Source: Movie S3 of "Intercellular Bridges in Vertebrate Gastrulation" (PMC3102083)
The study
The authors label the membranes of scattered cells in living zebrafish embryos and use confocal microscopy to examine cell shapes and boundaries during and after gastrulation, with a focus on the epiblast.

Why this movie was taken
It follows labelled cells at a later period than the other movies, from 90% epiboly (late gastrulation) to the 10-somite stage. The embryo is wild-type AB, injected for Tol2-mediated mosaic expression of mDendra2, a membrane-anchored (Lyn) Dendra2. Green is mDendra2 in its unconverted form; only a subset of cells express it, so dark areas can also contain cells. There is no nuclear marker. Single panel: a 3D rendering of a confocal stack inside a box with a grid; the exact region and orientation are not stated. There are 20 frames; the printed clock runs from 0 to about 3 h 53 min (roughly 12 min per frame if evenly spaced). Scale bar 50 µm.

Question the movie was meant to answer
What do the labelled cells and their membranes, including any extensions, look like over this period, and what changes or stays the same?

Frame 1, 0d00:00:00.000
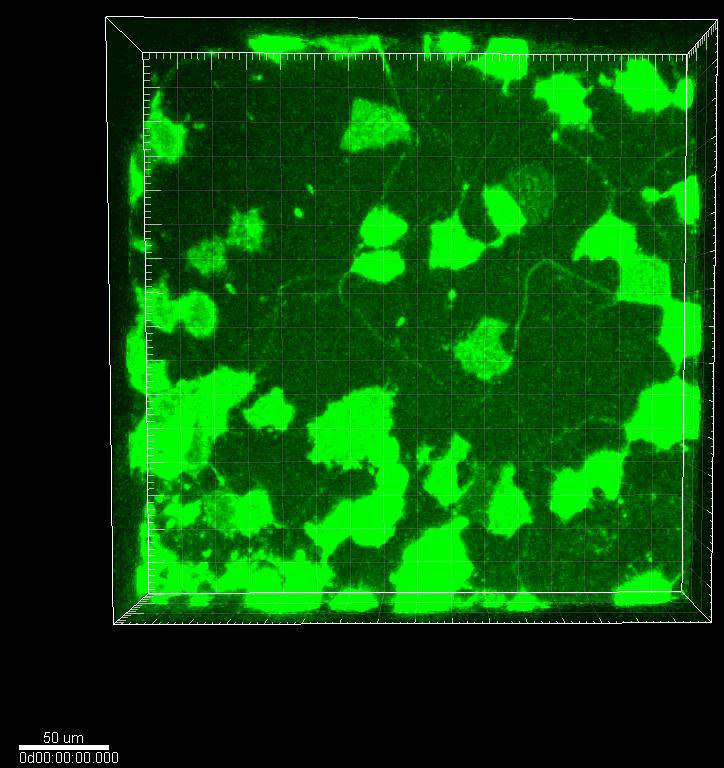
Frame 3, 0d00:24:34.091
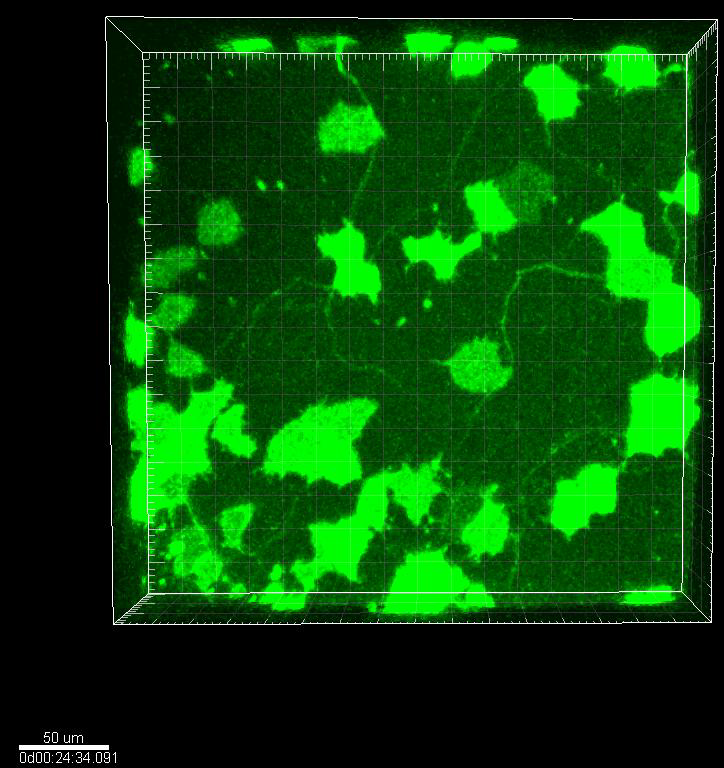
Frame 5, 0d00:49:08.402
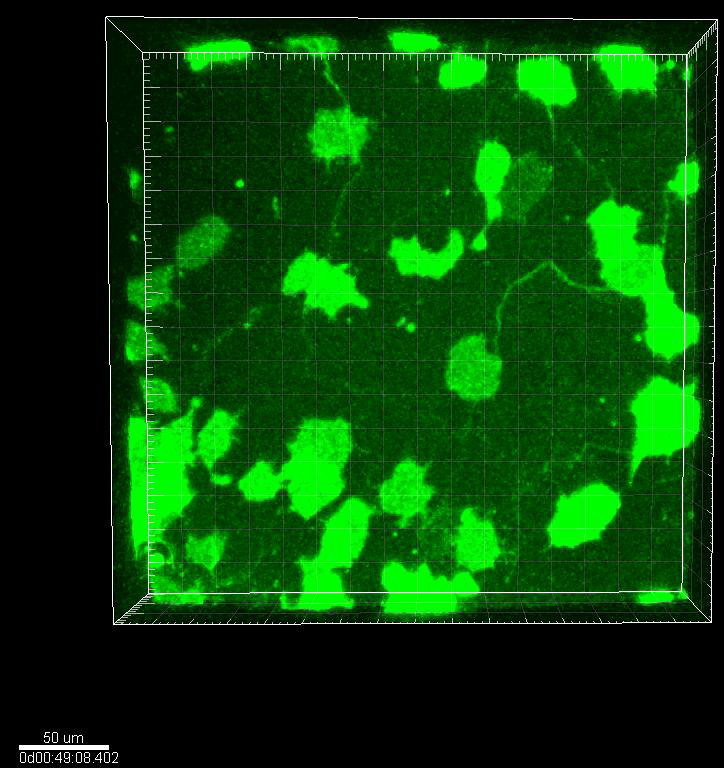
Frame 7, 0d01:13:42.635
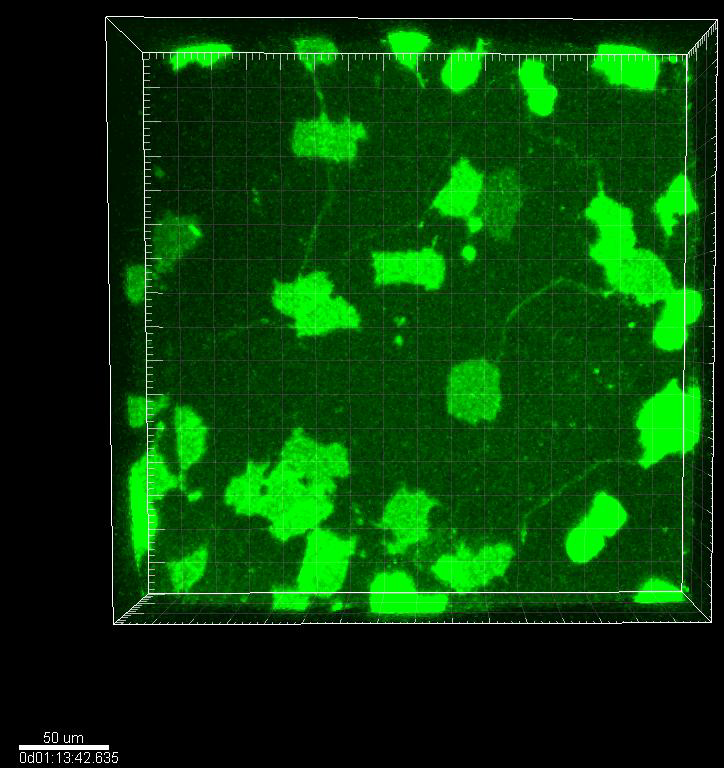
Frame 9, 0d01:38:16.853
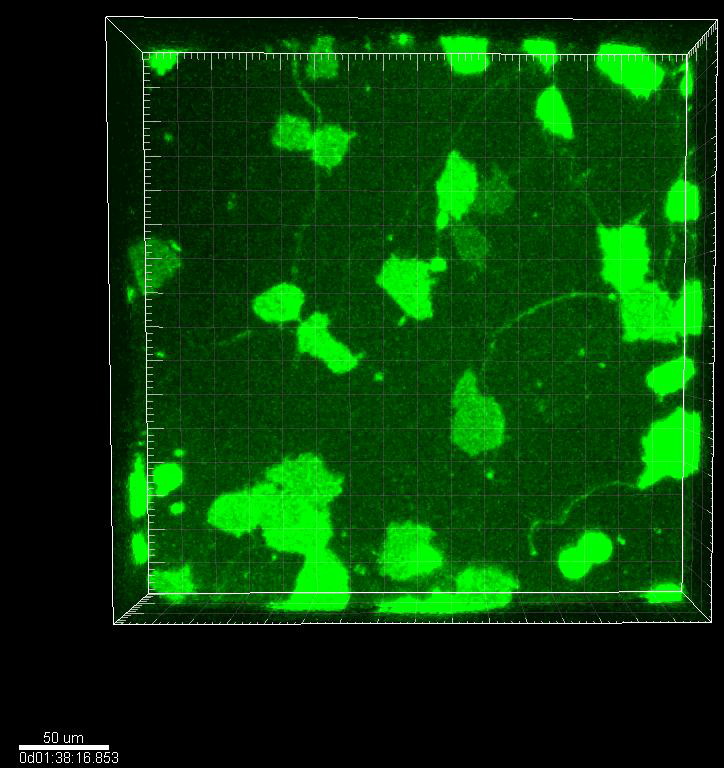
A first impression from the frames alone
One thread about 100 µm long persists throughout and still reaches one daughter after its cell divides. Seen: a curved thread lies between the central cell and the edge group at frame 1 and still joins these regions at frame 20. The central cell splits by frame 15, and afterwards the thread leads to the upper daughter. Established: most cytokinetic bridges are cut soon after division, and most actin-based protrusions last minutes. Inference: a nearly four-hour link that survives mitosis needs a stable structure or blocked abscission. Its origin predates the movie.

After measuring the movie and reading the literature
Long cell-to-cell bridge outlasts one cell's division
In one living zebrafish embryo, a single membrane thread about 0.1 mm long is visible for almost four hours and, after the cell near one end divides, leads towards only one of the two daughters, which fits what the source paper already reports for its "intercellular bridges", although unbroken attachment to that cell could not be shown.

First, what could not be shown. A single projection cannot prove that the thread joins the central cell. Against 40 control routes to the same cell, the last 2-10 µm of the thread beat every control in only 10 of 20 frames, and failed clearly in frames 8 and 10-17. It appears to stop short at frames 8, 10 and 11. Continuity, origin and blocked abscission were not tested.

Cells usually cut the last link to their sister soon after dividing; in the zebrafish surface layer it takes about 26 minutes. The first reader saw a thread lasting almost four hours that survives a division of the cell at one end.

The thread itself is real. It is traced in 20 of 20 frames, 93 µm long at the start and 128 µm at the end, and much clearer than routes through empty background. Its shape changes smoothly, so it is most likely one structure. A second thread in the same movie is lost at frame 13 and leaves fragments, so loss can be seen here.

The central cell divides at frames 14-15. Afterwards the thread leads to the upper daughter by eye in 6 of 6 frames. In frames 18-20, where the trace could have ended on either daughter, it ended on the upper one in 3 of 3, at 17-21 µm from the lower. This is one division of one cell.

Thinning or a change of depth is the likeliest reason for the faint end. The rivals are a brief break, or a thread that passes the cell: a faint process leaves the cell's other side in early frames.

A stable bridge fits the paper. Its other movies show one forming at division, one lasting over an hour, label moving along one, one breaking, and, in Movie S4, one left on a single daughter after division. Figure 3 supports continuity for other bridges.

The paper states both halves of the finding: bridges last to 10-13 somites, citing this movie, and later mitosis does not disrupt them, citing Movie S4. A length of about 100 µm is below its 215 µm mean. What remains is one further, later division example with uncertain contact, which the text does not mention. No closer work was found. The score is therefore low. The raw stack at frames 8-17 would settle the contact.

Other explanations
1. The thread passes over or under the central cell and ends on another one (about 0.2). For: a faint second process leaves the opposite side in frames 1-6 and the thread runs along the right flank in frames 1-3; the cell end is not above controls in frames 8 and 10-17. Against: its end moves with the cell and stays by the upper daughter. Needs the raw stack.
2. It detached about frames 8-15 and touched again (about 0.1). For: gaps by eye at frames 8, 10, 11. Against: the last 18 µm beats all controls at frames 9, 12 and 13, on the same route; thinning or defocus is simpler.
3. A one-ended protrusion from the edge group resting against the cell (about 0.1). For: brighter towards the edge group from about frame 7, unequal expression. Against: almost 4 h of persistence, and the paper's photoconversion of other bridges shows two-cell continuity.
4. Another filament takes over between frames (below 0.05). Against: smooth shape change.
5. Rendering artefact or grid line (below 0.02). Against: curved, moving, and crosses the fixed grid.
Rivals 1-3 overlap with being a bridge of the paper's kind, so these do not sum with the 0.8.

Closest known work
PMC3102083 (opened, the source): nearest. Same structure, stage, persistence and survival of mitosis. What is left as new is one further, later division example, with about 2.9 h before and 1 h after, where contact is uncertain.
PMC8034978 (opened in passages): surface-layer bridges last about 26 min in wild type and about 50 min in Rab25b mutants, and can be torn open by neighbouring mitosis. Different tissue and lifetime.
PMC9669650 (not opened, abstract): stable germline bridges from incomplete cytokinesis; different tissue.
PMC7994562 (not opened, abstract): one daughter inherits the midbody; not a long bridge to a third cell.

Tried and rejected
Tests that cannot be run on this movie: contact in depth (needs the raw stack), membrane continuity (photoconversion), origin (earlier imaging), and abscission (midbody marker). A forced trace as proof of contact was rejected, since a route always exists; control routes to the same cell were added, and these failed to support contact in 9 or 10 of 20 frames. Aimed traces in frames 15-17 were rejected as evidence for the upper daughter. The daughters merge in the mask at frames 18-20 and were split by watershed. Brightness as a test of exchange was rejected because the edge group is 38-83% saturated. Searches found no closer paper; they cover titles and abstracts only.

